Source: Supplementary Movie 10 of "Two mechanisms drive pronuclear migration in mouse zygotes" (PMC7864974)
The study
After fertilization, the paternal and maternal chromosomes are enclosed in separate male and female pronuclei. The authors inject mRNAs for fluorescent markers into mouse eggs, fertilize them in vitro, film the living zygotes, and test what the cytoskeleton does in moving the pronuclei.

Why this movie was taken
It is part of the experiments in which Spire2, a factor that nucleates actin filaments, is overexpressed. The zygote expresses EGFP-Spire2 (white) at a high level and H2B-mCherry (magenta), which marks chromatin and so shows the pronuclei. The paper calls the surface bulge in which the male pronucleus forms the fertilization cone. Single panel; each frame is a maximum intensity projection of 13 slices, 5 µm apart, so depth is flattened. The printed clock runs from 0 min (pronuclear formation) to 346.5 min over 22 frames, about 16.5 min apart if evenly spaced. Scale bar 10 µm. There is no control panel in this file.

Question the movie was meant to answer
When Spire2 is overexpressed, where is the Spire2 signal over time, and how do the positions of the pronuclei change within the zygote?

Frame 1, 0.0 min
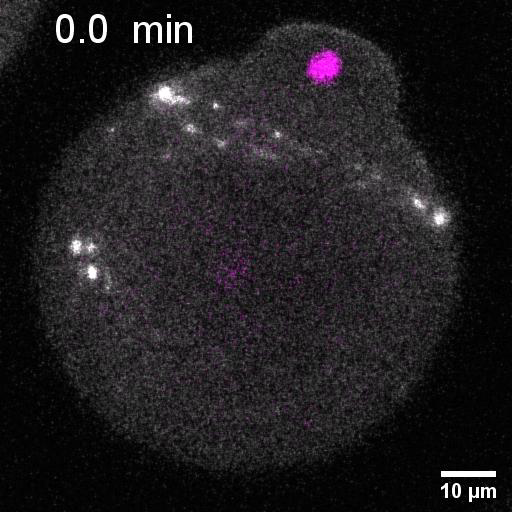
This is a one-cell mouse embryo at pronuclear formation, with the two parental genomes still packaged separately. The male pronucleus forms in the fertilization cone, the female usually near the second meiotic division site, and both must travel inward before the first mitosis. In mouse oocytes, Spire and Formin-2 build actin filaments on Rab11 vesicles [PMC5021521], and this study links Rab11a, Spire2 and F-actin to the cortex behind the male pronucleus. What carries the pronuclei further is less settled: one study finds that coarse centering needs an F-actin and myosin-Vb meshwork [PMC4725770], while dynein on microtubules is another candidate. Excess Spire2 tests how this transport responds to more nucleator, although EGFP-Spire2 reports the nucleator and not actin filaments themselves.

At time zero, the male pronucleus is a compact H2B-bright body about 5–6 µm across, high in a prominent cone, so its inward journey has barely begun. The female pronucleus cannot be identified securely; a faint H2B patch near the middle of the zygote might be it, or only weak, diffuse histone. Spire2 is spread thinly through the cytoplasm and concentrated in foci, many strung along the base of the cone over roughly 50 µm and others near the cortex on one flank. Spire2 foci also line the cone base in a companion zygote without deliberate overexpression, so they are probably vesicle clusters in their normal place. Overexpression aggregates could still look similar, and the projection hides their depth. No Spire2 enrichment surrounds the male pronucleus.

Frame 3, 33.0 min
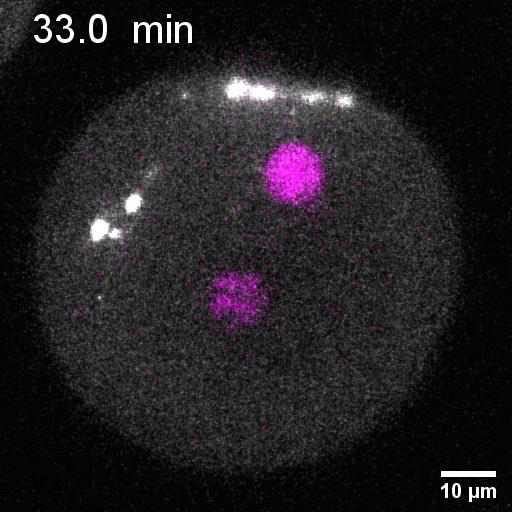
The fertilization cone has been resorbed, and the male pronucleus has left the cortex and is moving inward. In the first half of the interval the bulge flattens almost completely and the pronucleus descends about 9 µm while staying just beneath the surface, as expected if the collapsing cone carries it. In the second half it travels another 11 µm and pulls away from the cortex, so the push now outlasts the visible bulge. The presumed female patch, still in the first half, shifts about 4 µm in roughly the same direction. A flow or push of the cytoplasm away from the cone could move both; dynein on microtubules may also draw the male, and neither is labelled.

Both pronuclei are swelling, probably through nuclear import as chromatin decondenses: the male reaches about 10–11 µm. The uncertain central H2B patch brightens into a rounded body about 9 µm across, so it very probably was the female pronucleus, although its central position may hide a shallow depth.

Spire2 closes in behind the departing male. The foci strung along the cone base draw together from roughly 50 to 20 µm across and brighten, probably as the cone base contracts, and the flank foci brighten too. One focus lies against the male pronucleus midway, but most remain behind as it leaves, without forming a shell around it.

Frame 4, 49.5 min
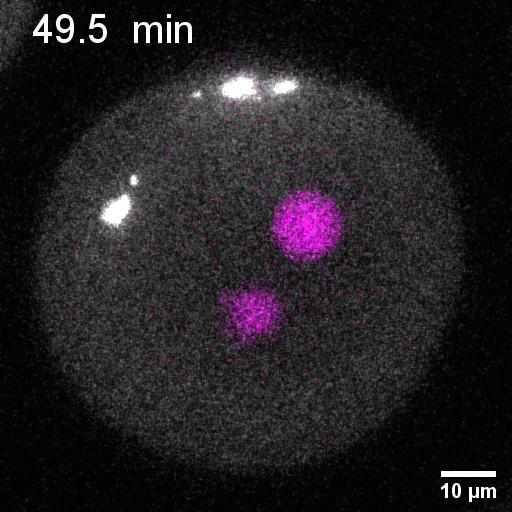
The male pronucleus keeps moving at an undiminished pace although the cone has gone, so a force within the cytoplasm is probably carrying it. It travels another 10 µm (about 0.6 µm/min, close to the previous step), leaving roughly 20 µm of cytoplasm between its edge and the former cone cortex.

The female pronucleus shifts about 4 µm in a broadly similar direction, away from the cone. For the male this is still inward, but the female has passed the zygote's middle and is going off center, from about 6 to 9 µm. A centering pull alone would not do that, so an actin-driven push or cytoplasmic flow from the cone side fits the female better; attraction toward the side where the male is heading is also possible. Dynein on microtubules could still add to the male's motion. The two close from about 25 to 19 µm apart mainly because the male moves faster. The male swells to about 12 µm and its H2B signal looks slightly thinner, consistent with chromatin spreading through a larger volume.

Spire2 keeps consolidating: the cone-site foci reduce to two large patches and the flank foci to one large and one small, probably by vesicle clustering or aggregation. None visibly accompanies the male, so any push from them would have to act at a distance.

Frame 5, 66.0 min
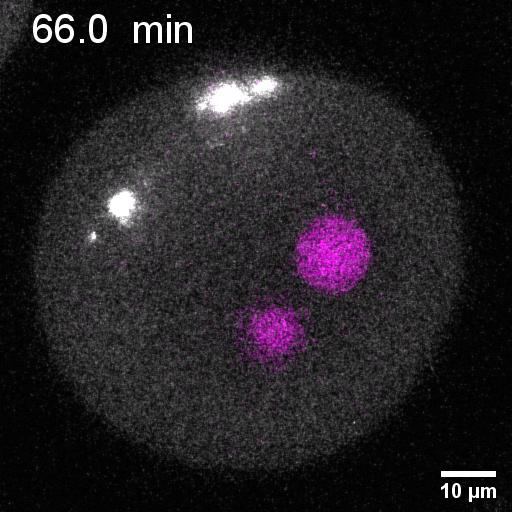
The two pronuclei now drift together more than they approach each other, suggesting that part of the motion comes from a force or cytoplasmic flow acting on both. The male slows to about 7 µm in this step (0.4 µm/min), the female speeds up to about 5 µm, and both move in nearly the same direction, so their centres close only from about 19 to 17.5 µm. This is overshoot, not centering: in projection both end farther from the zygote's middle, the male about 15 µm and the female about 13 µm off.

The shared path leads away from the side carrying the Spire2 clusters. Excess actin nucleated there could push or stir the cytoplasm. In another Spire2-overexpressing zygote of this study, injected oil droplets drift away from the Spire2 patch along with the pronuclei, which supports a push on the bulk cytoplasm; in the single control zygote filmed with H2B, the pronuclei only move gradually inward. Here actin is unlabelled, so this remains an inference. Rotation of the whole zygote is unlikely, because the clusters move toward each other by 1–3 µm instead of turning with the pronuclei.

Spire2 continues to coalesce: the two cone-site patches now nearly touch, with faint wisps just beneath, and the large flank cluster rounds up. Neither pronucleus acquires a Spire2 coat. The male swells slightly further.

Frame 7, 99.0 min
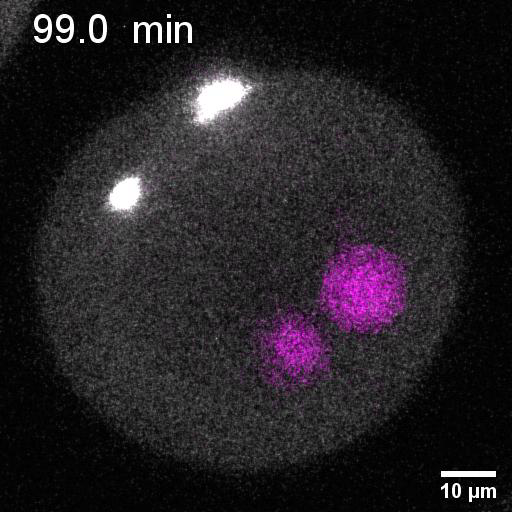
The two pronuclei keep drifting together away from the Spire2 clusters, so they are becoming more eccentric rather than centering. The male covers about 4 µm in each of the two steps (roughly 0.25 µm/min, slower than before), and the female about 3 µm and then 2 µm. Their centres close only from about 18 to 16 µm, but because the male has swollen to about 14–15 µm, their edges nearly meet in projection. The male now lies about 21 µm from the zygote's middle and the female about 17 µm.

The large Spire2 clusters barely shift, which again argues against rotation of the whole zygote. Actin nucleated at the clusters probably pushes the cytoplasm, or drives a flow, that outweighs whatever centers the pronuclei; with neither actin nor flow labelled, this remains a guess.

The two cone-site patches fuse into one compact cluster and the small flank focus disappears, probably absorbed by its large neighbour. Neither pronucleus gains a Spire2 coat, consistent with a force acting at a distance.

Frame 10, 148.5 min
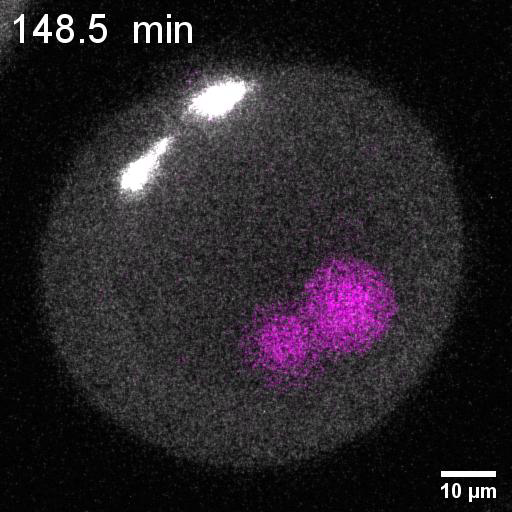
The pronuclei finish their approach and stop moving outward, so the shared drift away from the Spire2 clusters has stalled. The male moves about 2 µm toward the female in the first step, reducing their separation from about 16 to 13–14 µm. Their outlines then touch or slightly overlap, although in projection they could still be separated in depth. Afterward they creep together at about 0.1 µm/min or less, and the male, now about 15–16 µm across, ends near 19 µm from the zygote's middle instead of 21; the female ends near 16 µm instead of 17. The Spire2 clusters are as bright as ever, so the outward push either weakens without losing Spire2 or is now balanced by an inward force or by the cytoplasm compressed against the far cortex. The movie cannot choose between these.

The flank cluster sends a thin Spire2 tail toward the cone-site cluster, then thickens it until the whole cluster is teardrop-shaped and the gap shrinks from about 15 to 5 µm. The directed tail suggests an active link along actin rather than simple coalescence. Myosin V is a plausible motor, because it binds Spire and Rab11 in one complex [PMC5021521], but contraction of an actin network joining the clusters would look the same.

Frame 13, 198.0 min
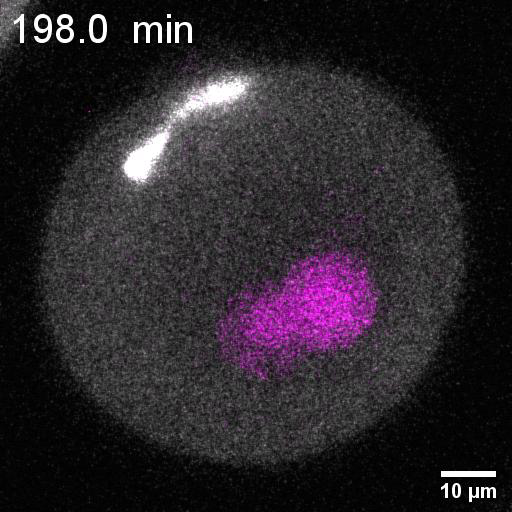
The touching pronuclei now move back toward the zygote's middle as a pair, reversing their earlier outward drift. Both creep inward steadily at roughly 0.07 µm/min: the male ends about 16 µm from the middle instead of 19, the female about 13 µm instead of 16. Their separation stays near 13 µm, so a shared force is probably carrying them. Dynein on microtubules is a good candidate, but centering by an F-actin and myosin-Vb meshwork, described in other mouse zygotes [PMC4725770], would look the same. The Spire2 clusters persist at the cortex while this happens, losing only a little signal, so Spire2 signal alone does not predict an outward push. The actin push proposed earlier must have weakened or been overcome, if it existed.

The cone-site Spire2 cluster flattens along the cortex, then draws out a tail that meets the flank cluster's tip, forming a bridge that thickens. The flank cluster itself advances only about 2 µm, so both clusters now extend toward each other. The joined clusters stay stretched, consistent with tension along actin, although actin is unlabelled. The cortex on this side is also flatter than elsewhere, leaving the zygote about 6% longer than wide, which fits local cortical tension.

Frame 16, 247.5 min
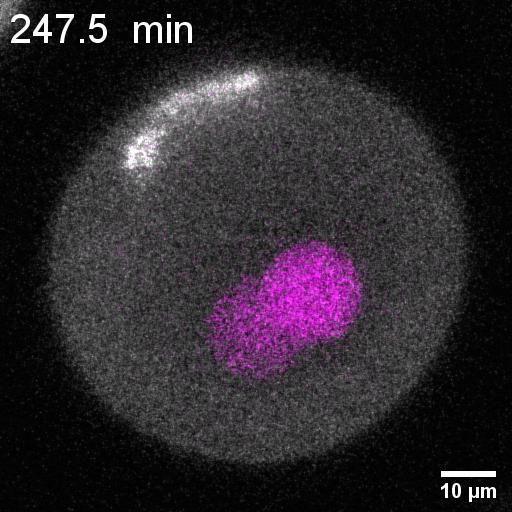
The Spire2 clusters now disperse instead of coalescing further, while the male pronucleus continues toward the zygote's middle. The flank cluster first sheds a hazy fringe on the side away from the bridge, then becomes dimmer and granular. The cone-site cluster thins into a faint arc hugging the cortex. Cytoplasmic Spire2 brightens by roughly a tenth over the same interval, so bleaching does not explain the fading, and some Spire2 or its vesicles may be returning to the cytoplasm; new protein from the injected mRNA could contribute. Probably the vesicles are detaching from one another and spreading along cortical actin. The earlier stretching may therefore have been the start of spreading rather than a sign of tension.

The male covers about 4 µm and ends about 12 µm from the middle instead of 16, whereas the female shifts sideways and stays near 13 µm. The pair consequently tilts at a nearly constant separation of about 13 µm. That weakens the idea of one shared force moving both equally; the centering force may be acting more strongly on the larger male, now about 17 µm across. Fading Spire2 may also mean less opposing actin push, but the inward movement began before the fading.

The female's compact H2B-bright core gives way to a more even disc about 15 µm wide, probably as its chromatin spreads, although the coarse depth sampling could also change this appearance.

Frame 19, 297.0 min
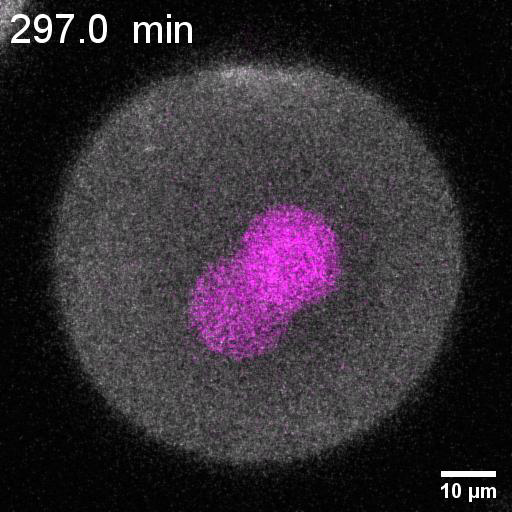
The Spire2 clusters disassemble almost completely, and the pronuclei center faster as a pair. The bridge breaks first, leaving a hazy flank cluster; this shrinks to a small hook on a thin cortical arc, and finally only a speck and a faint patch at the former cone site remain. Cytoplasmic Spire2 brightens by about a fifth, so bleaching or loss of Spire2 is unlikely, and dispersal into the cytoplasm, with some new synthesis, fits better.

The zygote rounds up at the same time. The cortex that lay flattened beside the clusters bulges back out, and the cell goes from about 4% longer than wide to almost circular. Local cortical tension was probably maintained by actin at the clusters and is released as they go, although actin itself is not labelled.

The male pronucleus moves about 2.5, 1.5 and then 3.5 µm, ending roughly 6 µm from the zygote's middle instead of 12. The female shifts only about 1 µm per step at first, then moves about 3 µm in nearly the same direction and ends near 9–10 µm. Their separation stays around 13–14 µm, which revives the idea of a shared force. Their midpoint now approaches the middle at about 0.12 µm/min, more than twice as fast as in the previous interval, as expected if the clusters had sustained an opposing actin push. The timing fits, but without an actin label it cannot establish the cause.

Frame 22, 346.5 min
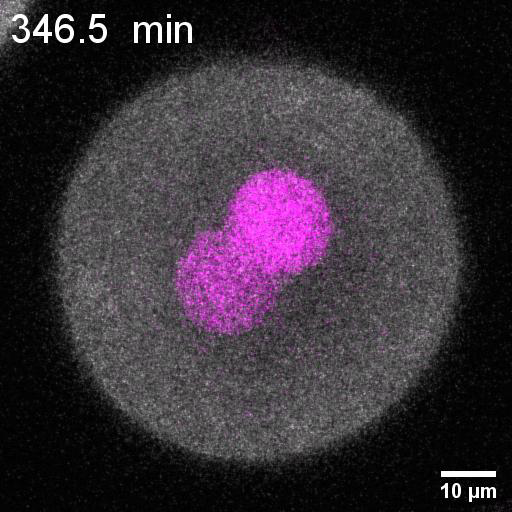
The touching pronuclei finish centering as a pair, with their shared midpoint moving from about 4.5 to 1–2 µm from the zygote's middle. They shift together toward the former cone side, reversing their early drift: the male about 2, 3 and then 1.5 µm, the female slightly less at first and then about the same. The female ends about 7–8 µm from the middle. The male passes its closest point and ends near 8 µm instead of 6, so its own distance no longer measures centering. The two move as a unit while their centres spread slightly, from about 14 to 15 µm. One force may therefore position the pair; dynein on microtubules and an actin and myosin-Vb meshwork [PMC4725770] are both candidates.

The last cone-site Spire2 patch fades, leaving diffuse cytoplasmic signal without a coat around either pronucleus, and the zygote stays round. Centering therefore continues without visible Spire2 clusters, which fits a relieved actin push but cannot prove it without actin labelling. Both pronuclei remain rounded, the male about 18 µm and the female about 17 µm across, with diffuse H2B and no resolved chromosomes, so mitotic entry is not evident.

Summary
The pronuclei are driven inward, overshoot the zygote's middle away from the Spire2 clusters, and then center. Probably cone flattening and cortical actin push first, and a centering force wins later; dynein on microtubules or an F-actin and myosin-Vb meshwork [PMC4725770] could supply it. Neither actin nor microtubules are labelled, so these assignments rest on other work. From 0 to 33 min the fertilization cone is resorbed and the male pronucleus descends about 20 µm and detaches from the cortex. It keeps moving at about 0.6 µm/min to 49.5 min, while the female, now clear, already passes off center. From about 50 to 99 min both drift away from the clusters, leaving the male about 21 µm off center. The pronuclei touch in projection by 148.5 min, then return together, their midpoint moving at about 0.05–0.07 µm/min until 247.5 min and about 0.12 µm/min afterward; by 346.5 min it lies within 2 µm of the middle. Spire2 foci draw together into bright patches by 49.5 min, stretch and join by 198 min, and disperse from about 215 min, leaving only diffuse signal. As they disperse the zygote rounds up. The male swells to about 18 µm and the female to about 17 µm.

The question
The movie answers the descriptive question well. Spire2 starts as foci near the cone base and one flank (0 min), becomes large clusters at or near the cortex there (49.5 to 148.5 min), spreads into a cortical arc (247.5 min), then turns diffuse (346.5 min). No shell forms around either pronucleus. The pronuclei overshoot away from the clusters (worst near 99 min, still evident at 148.5 min), then center together (247.5 and 346.5 min). Whether excess Spire2 caused the overshoot is only partly answered here: the geometry fits and centering speeds up once the clusters go, but return began before they faded. Companion movies support a causal link. In a control zygote the male approaches the middle gradually over hours with no joint detour. In another Spire2-overexpressing zygote the pronuclei reverse as the first Spire2 patches fade and a new one builds up on the opposite side, and in a third, oil droplets drift away from Spire2 with the pronuclei. These are single zygotes with no actin label, and flattened depth limits this movie, so cause remains likely rather than shown.

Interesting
1. The Spire2 clusters fuse, stretch toward each other and dissolve while cytoplasmic signal, rising throughout, climbs faster. This could reflect vesicle gathering and release; overexpression aggregates are possible. A fixed cell-cycle timer is not enough, because a large patch in a companion zygote persists beyond 8 h. The sequence is clear, its cause uncertain. Test: co-image Rab11a and F-actin, photobleach clusters, and use low-level or endogenously tagged Spire2.

2. The pronuclei go off center together and return at nearly constant separation (about 13–15 µm). They could be mechanically coupled or share a cytoplasmic flow; the droplet movie favours flow for the outward phase. Confidence in the motion is moderate, because depth is lost. Test: track in 3D with flow tracers, and inhibit actin or dynein acutely before and after contact.

3. The cortex beside the clusters is flattened while they are bright, making the zygote about 6% longer than wide, and the cell becomes circular between about 231 and 280 min as they disperse. Actin built at the clusters could raise cortical tension locally and relax when Spire2 leaves. The shape change and its timing are clear, the cause a guess. Test: image F-actin and myosin with Spire2, measure local cortical tension by micropipette, and remove actin locally.

